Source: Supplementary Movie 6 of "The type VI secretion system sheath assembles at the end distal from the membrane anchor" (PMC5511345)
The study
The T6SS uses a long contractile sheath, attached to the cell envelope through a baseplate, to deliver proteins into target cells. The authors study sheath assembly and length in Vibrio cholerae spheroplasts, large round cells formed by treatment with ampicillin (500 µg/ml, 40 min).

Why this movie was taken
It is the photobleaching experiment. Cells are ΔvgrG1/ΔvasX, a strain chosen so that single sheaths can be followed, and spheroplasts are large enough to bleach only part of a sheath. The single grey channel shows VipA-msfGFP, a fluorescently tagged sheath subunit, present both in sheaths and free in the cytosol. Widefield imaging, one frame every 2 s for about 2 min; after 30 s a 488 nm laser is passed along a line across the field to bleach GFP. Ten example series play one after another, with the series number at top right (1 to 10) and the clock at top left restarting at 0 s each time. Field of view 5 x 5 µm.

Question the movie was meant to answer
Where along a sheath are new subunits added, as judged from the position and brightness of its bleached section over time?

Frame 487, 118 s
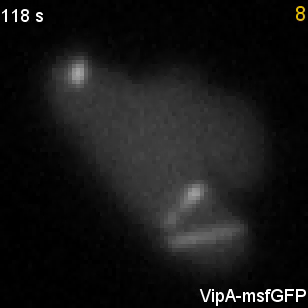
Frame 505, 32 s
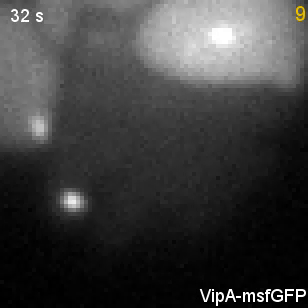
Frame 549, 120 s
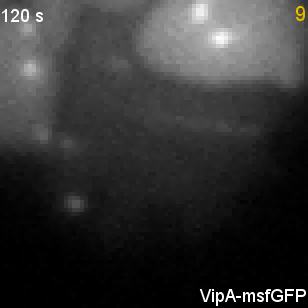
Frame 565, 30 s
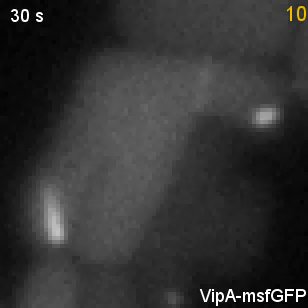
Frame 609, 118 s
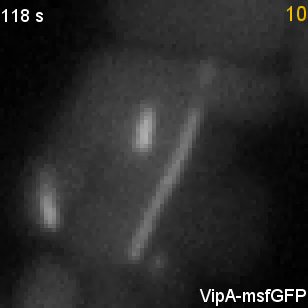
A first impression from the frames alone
A sheath fires while apparently still growing in mid-cell, although long stalled sheaths stay extended. Seen: this sheath lengthens from a spot to about 1.1 µm between 62 and 86 s, its tip still well inside the cell in projection at 82 s. By 94 s it is a short, thick, free rod. The first sheath in the same cytosol stays extended, and those in series 1-3 stay extended for tens of seconds after reaching the far envelope. Inference: reaching the far membrane is neither sufficient nor strictly required for firing. A sheath not yet capped or stabilised at its far end may be more prone to contract, as might one with a poorly anchored base at a concave corner.

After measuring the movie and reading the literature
One bacterial harpoon fires before crossing the cell
In one round bacterial cell, a molecular harpoon lengthens until the last image before it snaps to about half its length, with its tip still more than a micrometre short of the cell edge as seen from above, although whether it touched the cell's upper or lower surface cannot be seen.

Two tests that the claim needs cannot be run here: a z-stack to place the tip, and TssA or TagA labels to show capping. What follows rests on one event.

The type VI sheath grows from a baseplate at the envelope, and V. cholerae sheaths usually cross the cell before contracting. In series 10 the second sheath lengthened at 33 nm/s, its tip 0.62 um from the corner at 70 s and 1.25 um at 90 s, with no plateau. At 94 s it was a rod about 0.71 um long, with total signal close to that of the extended sheath. Along its axis the cell edge lay at about 2.7-2.8 um, so the tip was more than a micrometre short in projection. The observation holds.

Several measurements limit the reading. Signal falls gradually toward the tip at 90 s, the growth steps are uneven, and the projected speed is below that of the neighbouring sheath (39 nm/s). Each fits a tilted sheath whose tip nears the upper or lower membrane. The narrow width along the sheath speaks against a steep tilt. A pause of a few seconds would also be missed.

The contrast with stable sheaths is weaker than stated. The long sheath was itself still growing when its neighbour fired, and was followed for only 12-16 s after stopping. Among 5 contractions with a readable earlier length, this one alone was still growing; 4 had stopped first, in series 5 and 7 and twice in Movie 4. No clean repeat appeared in Movies 2-4, where 10 s sampling is a weak test.

The source paper does not discuss the event in what I read. Its Fig. 4a shows a sheath labelled polymerizing at 60 s and contracted at 64 s. Later work from the group covers the variety: about two thirds of V. cholerae sheaths contract within 5 s of full assembly, about 27 % stay extended after reaching the far side, and without TagA they do not stay extended. It adds that some sheaths may contract before or right after reaching the far side, as in Acinetobacter baylyi.

The likeliest account is a sheath not held at its distal end that fired early (0.75); that its tip touched no membrane is an even bet (0.5). A loose base is possible, since the rod lies off the corner and turns, but diffusion would look the same. Cause and mechanism are untested. What remains new is at most one spheroplast example of a known behaviour.

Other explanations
(1) Tip had just met the upper or lower membrane, about 0.35. For: no z information; S2's projected speed is lower than S1's, allowing about 30 degrees of relative tilt and up to about 0.8 um of depth at 1.3 um if true speeds were equal; signal tapers toward the tip at 90 s. Against: width stays as narrow as S1's. This would be firing right after contact, the commonest class in print. (2) Poorly anchored base at the corner, about 0.3 as a contributor, not exclusive. For: the rod centroid at 94 s lies about 0.86 um from the corner, beyond the mid-point of the extended sheath, and the rod then turns. Against: up to 4 s of diffusion could do the same; untested. (3) Subunit depletion, <0.1: S1 in the same cell kept growing past 94 s. (4) Laser damage, <0.1: bleach at 30 s, S2 visible only from about 62 s; the authors report no effect of bleaching on dynamics. (5) Splice or display artefact, <0.02: S1 and the cell continue unchanged.

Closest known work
Nearest, opened in passages: PMC6745524. Same: V. cholerae, 300 cells, about two thirds contract <5 s after full assembly, about 27 % stay extended, TagA holds sheaths (average 50 s, up to 220 s); its Discussion says some assemblies may 'contract either before or right after reaching the opposite side of the cell', as in Acinetobacter baylyi (Ringel 2017; searched in a check, not found, not read). Differs: its V. cholerae data are from cells not described as spheroplasts, and firing before contact is stated for A. baylyi. Left as new: at most one V. cholerae spheroplast example that looks like firing before contact, seen in projection. Also opened in passages: PMC7545191, a relocated tagA-mutant sheath grew at least 10 s prior to contraction; PMC7896307, TagA secures the distal end and keeps sheaths extended. Abstract only: PMC6450956, both ends attached, two-way contraction in E. coli. Source: PMC5511345, Fig. 4a.

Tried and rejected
Tip fits at 62 and 66 s failed or were unreliable because S1 and S2 overlap; not used. Thresholded sums mixed in background; per-length fits used instead. Thresholded rod length replaced by an edge fit. Candidate repeat in Movie 2, frames 137-139, rejected: the sheath shifts, its tip is near the right edge at 138, sampling 10 s. Movie 2 frames 125-155 and 156-186 are the same cell twice (mean difference 0.6-0.8 grey levels) and count once. Movie 3 cells too crowded to follow tips. Series 6 top contraction is partly out of frame and focus; series 1, 4 and 8 late changes were not readable as contractions with a known earlier length, so they are left out of the 5. Movies 1 and 5 (1 min and 30 s sampling) not opened. My first report cited series 8 as a contracted sheath that moves; that was not established and is withdrawn.

